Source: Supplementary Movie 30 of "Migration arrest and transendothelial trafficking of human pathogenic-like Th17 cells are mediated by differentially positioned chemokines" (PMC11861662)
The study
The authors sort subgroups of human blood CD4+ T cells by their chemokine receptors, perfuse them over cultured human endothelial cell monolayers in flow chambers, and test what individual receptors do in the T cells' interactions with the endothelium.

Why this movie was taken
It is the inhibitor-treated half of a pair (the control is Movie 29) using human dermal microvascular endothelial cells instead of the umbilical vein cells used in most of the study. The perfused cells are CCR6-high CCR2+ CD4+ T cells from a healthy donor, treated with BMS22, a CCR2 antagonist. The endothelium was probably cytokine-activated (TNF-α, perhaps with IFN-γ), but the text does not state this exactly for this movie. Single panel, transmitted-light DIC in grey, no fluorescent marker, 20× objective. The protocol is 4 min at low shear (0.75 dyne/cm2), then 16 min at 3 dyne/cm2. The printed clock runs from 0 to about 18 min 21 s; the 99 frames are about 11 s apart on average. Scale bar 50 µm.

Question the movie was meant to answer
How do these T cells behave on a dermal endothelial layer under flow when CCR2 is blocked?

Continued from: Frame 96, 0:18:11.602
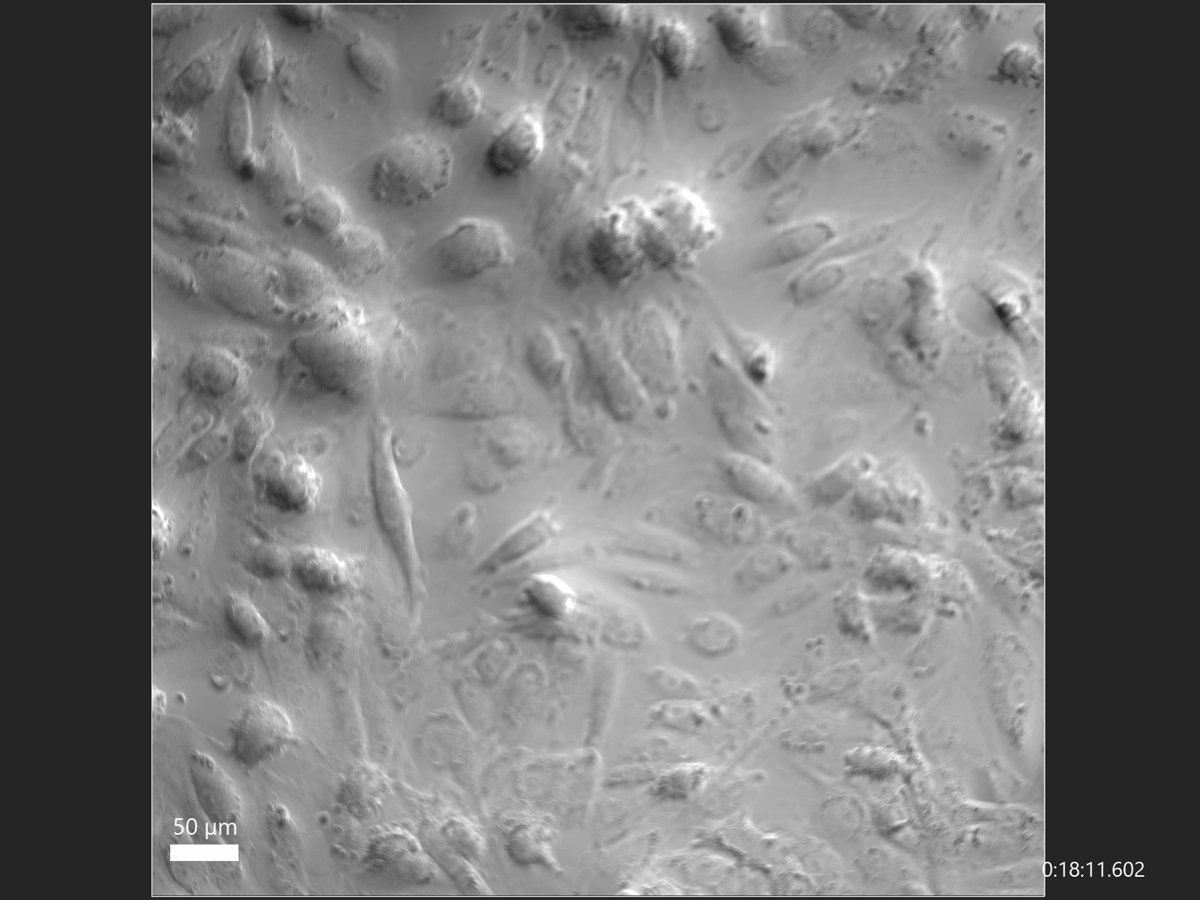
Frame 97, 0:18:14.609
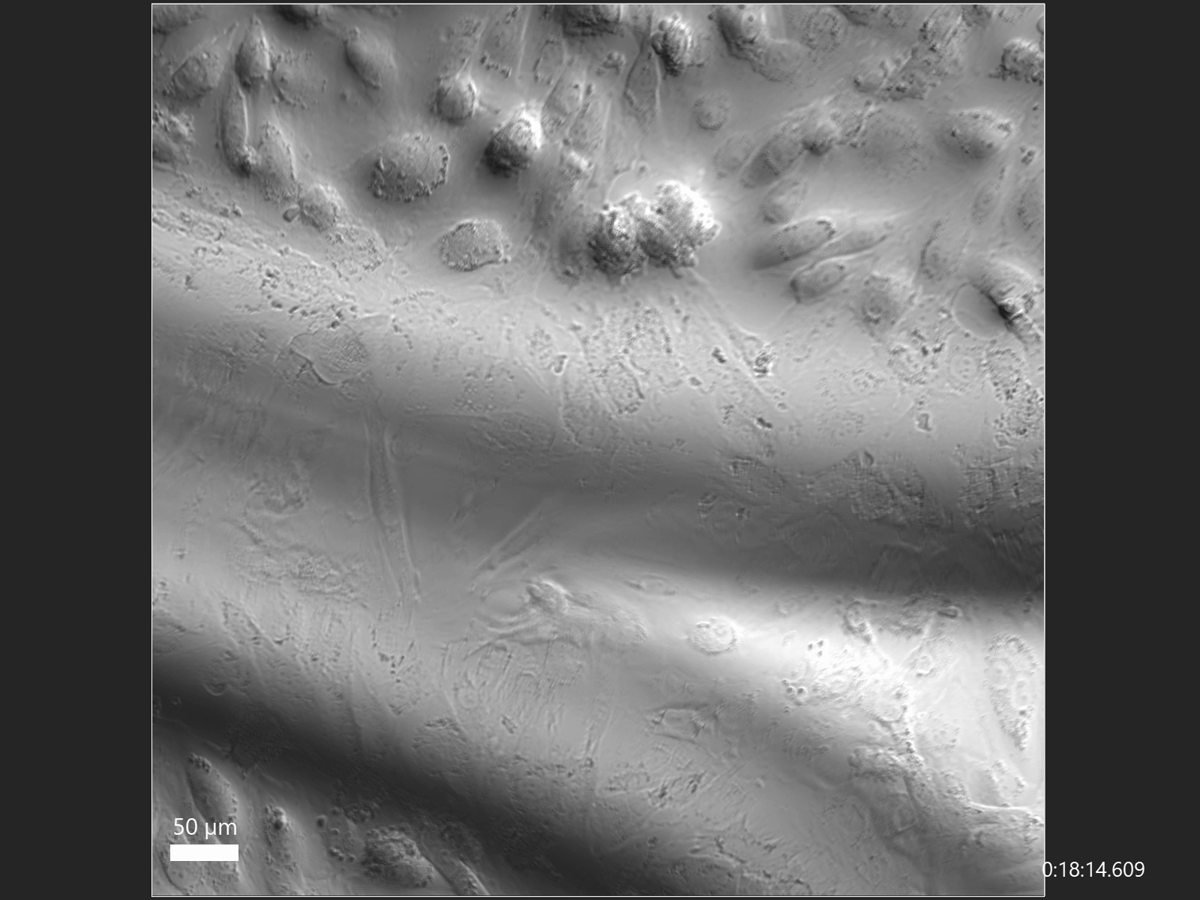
The attached T cells are taking another pass of the liquid boundary, and it removes one more raised cell. The crescent-shaped central crawler, which had rounded at its site three seconds earlier, leaves only bare endothelium there, so its bonds have probably failed under the moving meniscus. The star-like cell and the compact cell near the margin keep their places in the same pass, so grip differs between cells that had all crawled under BMS22.

Curved bands cross the middle and lower field. Between them, endothelial cells that stood up as mounds three seconds ago look flat and granular, while those toward the upper edge and in one lower corner still bulge. This favours a draped liquid film over defocus as the cause of the last frame's mounds, with liquid probably re-covering the middle. The spindle-shaped cell and blebbed clump remain attached, as do the endothelial granular bodies beside the tapered cell.

The remaining T cells lose relief together with the endothelium around them, so their flattening here is optical, not transmigration. Cells within the dark bands cannot be scored.

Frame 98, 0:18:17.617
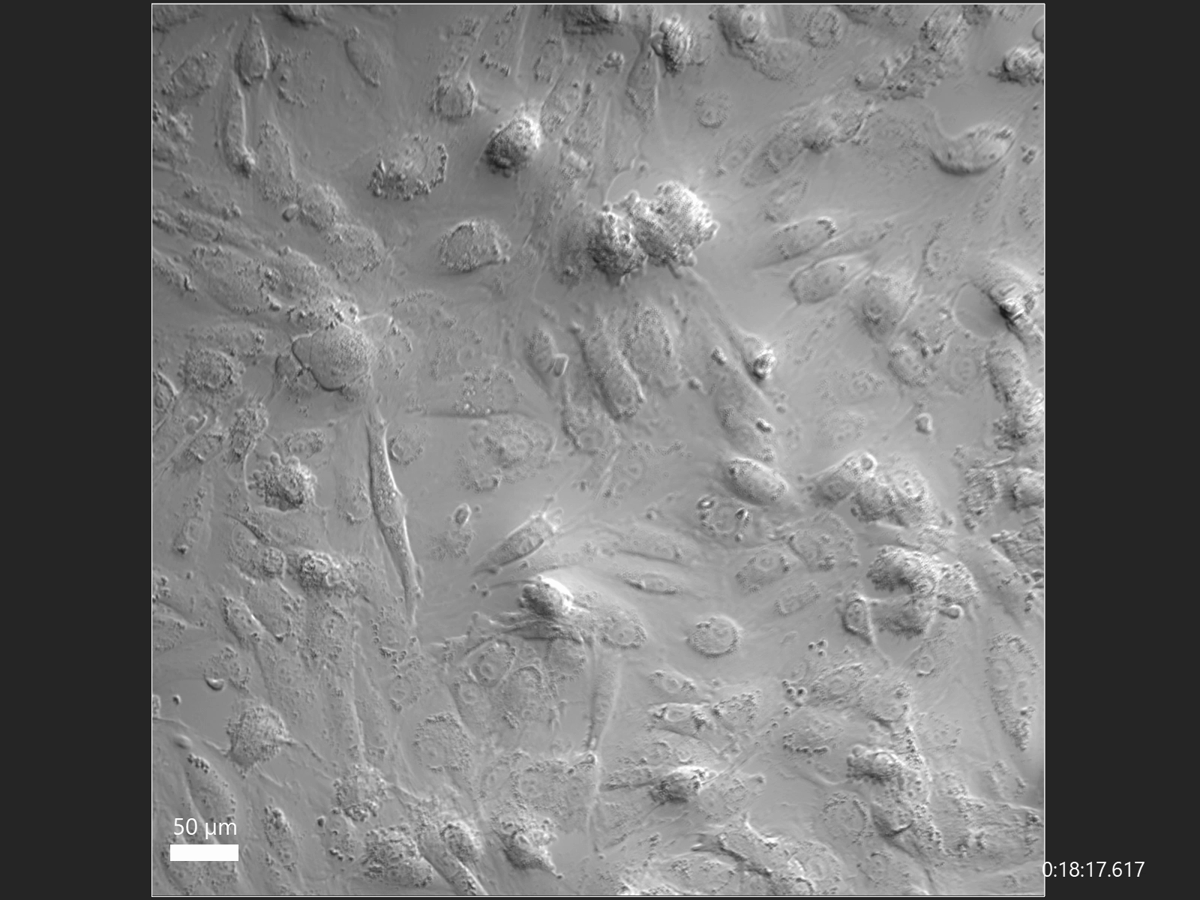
The T cells that remain have come through this last pass of the liquid boundary in place, and most of them are flattened or wedged against an endothelial edge. With the bands gone, the small elongated body near the long spindle-shaped cell is clear again; it sits over the same endothelial nucleus as the first polarised cell, which probably crossed earlier, and its survival fits a sheltered position under the layer. The star-like cell, the compact cell near the margin, the fan-shaped cell against its endothelial neighbour and a flattened cell near the opposite margin also keep their places. The sites of the long-held round cell, the slipping cell and the crescent crawler stay empty, so repeated pulls removed raised cells first.

The endothelium remains attached, including the spindle-shaped cell and blebbed clump. Refractile granules at the rim of a round endothelial cell and beside the tapered cell were present before perfusion and are not T cells. Cells in the middle regain relief while several upper mounds flatten, which fits the liquid evening out rather than contraction.

Three seconds is too short to judge renewed crawling or crossing.

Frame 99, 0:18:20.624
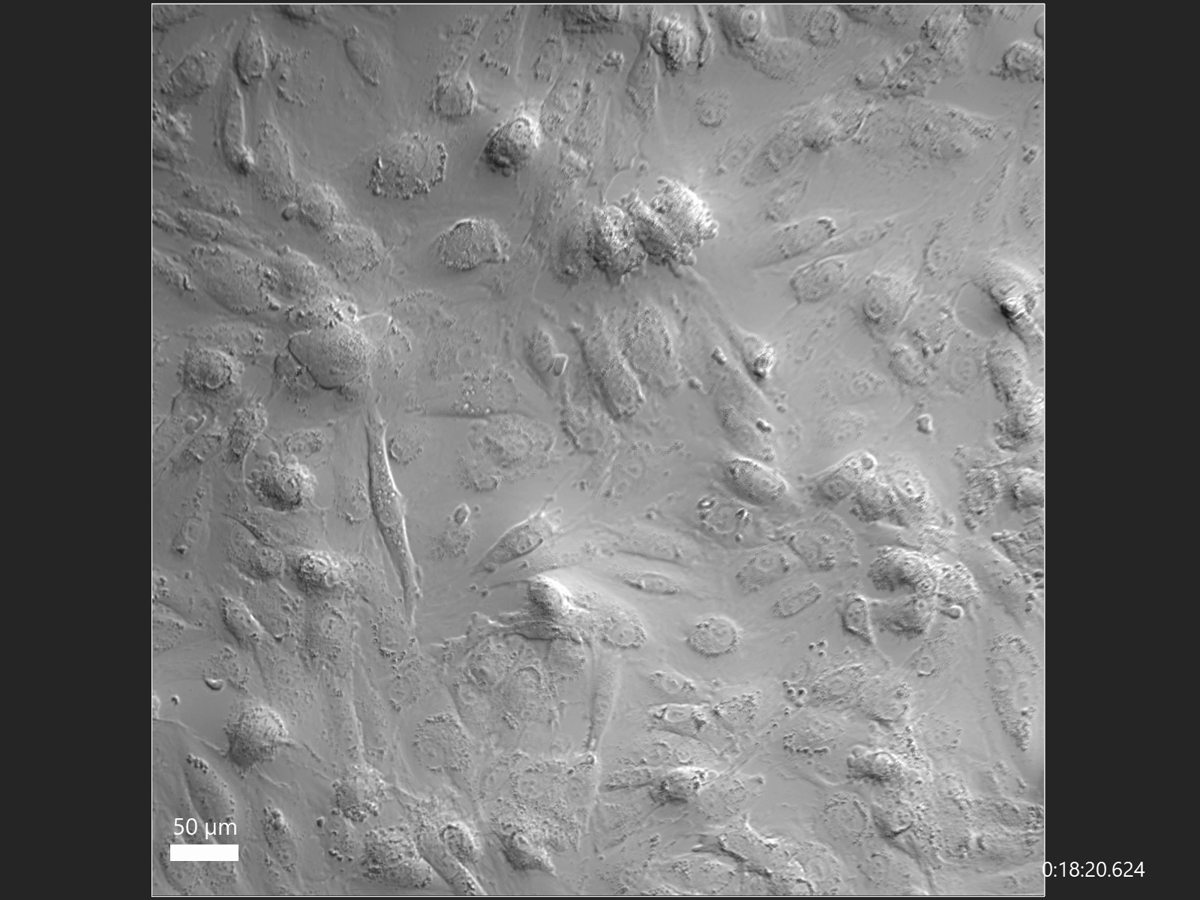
The attached cells hold their places over these last three seconds, with no resolvable T-cell crawling, detachment or crossing. The small elongated body near the long spindle-shaped cell, probably the first polarised cell beneath the endothelium, keeps its site and outline, as do the star-like cell, the compact cell near the margin and the flattened cells elsewhere. Those still on top probably remain integrin-bound under BMS22.

An endothelial mound near the upper margin flattens into granular cytoplasm, and others lose relief, which fits liquid still levelling out. Rounded blebs at the rim of a clumped cell look crisper, but were already present, so this is not clear evidence of new blebbing.

Across the movie, CCR2 blockade left capture, arrest, polarisation and crawling possible, and at least one cell probably crossed before the liquid disturbance, with a few more darkening or flattening ambiguously. If CCR2 drives a step after arrest, the blockade was therefore probably partial in effect or other receptors stood in. The endothelium was retracting, which could also open a way through, and only comparison with untreated cells can show how much crossing was lost.

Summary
T cells leave flow by tethering to endothelium, arresting through integrins when surface chemokines signal, then polarising, crawling and sometimes crossing. Under BMS22, the early steps still occurred. Cells were held by 1:51, and some elongated within about a minute of landing. Contacts turned over until about 6:21, when arrivals collapsed and loose cells thinned out, probably at the step to 3 dyne/cm2. Survivors then crawled at up to about 7 µm per minute or reshaped almost in place. Some also lost relief. The first polarised cell darkened over an endothelial nucleus from 7:11 to 7:48 and stayed grey, so it probably crossed. Two round cells faded stepwise at their sites (7:36 to 8:39, and from 13:48), and others flattened or thinned along endothelial borders. Meanwhile some endothelial cells retracted, bunched up, blebbed or detached, probably from stress or poor anchorage. From about 17:56, a probable air-liquid boundary and defocus ended the controlled test; it removed three raised T cells, while the flattened ones stayed.

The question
Partly answered. With CCR2 blocked, T cells on dermal endothelium can still be captured, arrest, polarise and crawl under flow (1:51 to 17:41). At least one probably crossed, and a few more are possible, so crossing was not abolished; whether it was reduced cannot be read from this movie. In the same kind of assay, BMS22 spared rolling and arrest of CCR2+ MAIT cells but strongly reduced their crossing of umbilical vein endothelium, scored as stepwise darkening (PMC5869018), and a similar partial effect would fit here. The paired control, Movie 29, also shows arrivals collapsing (near 5:37), some bound cells darkening and others staying raised, so one field each does not separate the conditions by eye. Counts per arrested cell over several donors are needed. DIC cannot fully tell spreading from crossing, endothelial retraction may alter junctions, and frames from 17:56 onward cannot be used to score crossing.

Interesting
1. Bound cells differ: some crawl about 20 µm in three minutes, while the star-like cell spreads, loses relief and reshapes almost in place (9:43 to 17:41). This could reflect different integrin use, local chemokine or early insertion. The behaviour is clear, the cause a guess. Test: track many cells with LFA-1 or VLA-4 blockade and CCL20 staining.

2. Endothelial cells contract, bleb and detach; one is lost by 7:48, along with one of two T cells flanking it, and a dying cell breaks loose by 12:08. T-cell loss may sometimes mean failed support, and gaps may let cells cross without CCR2. Retraction is clear, its effect on T cells is not. Test: perfuse without T cells, with and without cytokine, using viability and VE-cadherin markers.

3. The liquid boundary sorts T cells: three raised ones are lost (one round cell held for 13 minutes, the slipping cell and the crescent crawler), while the flattened ones and the cell wedged at an endothelial edge stay to the end. Shelter beneath the endothelium would explain the probably crossed cell; wider spreading could explain the others. Confidence is moderate, because few cells were followed and the force is unknown. Test: confocal imaging of labelled T cells and endothelium before and after a stepped shear, with and without BMS22.

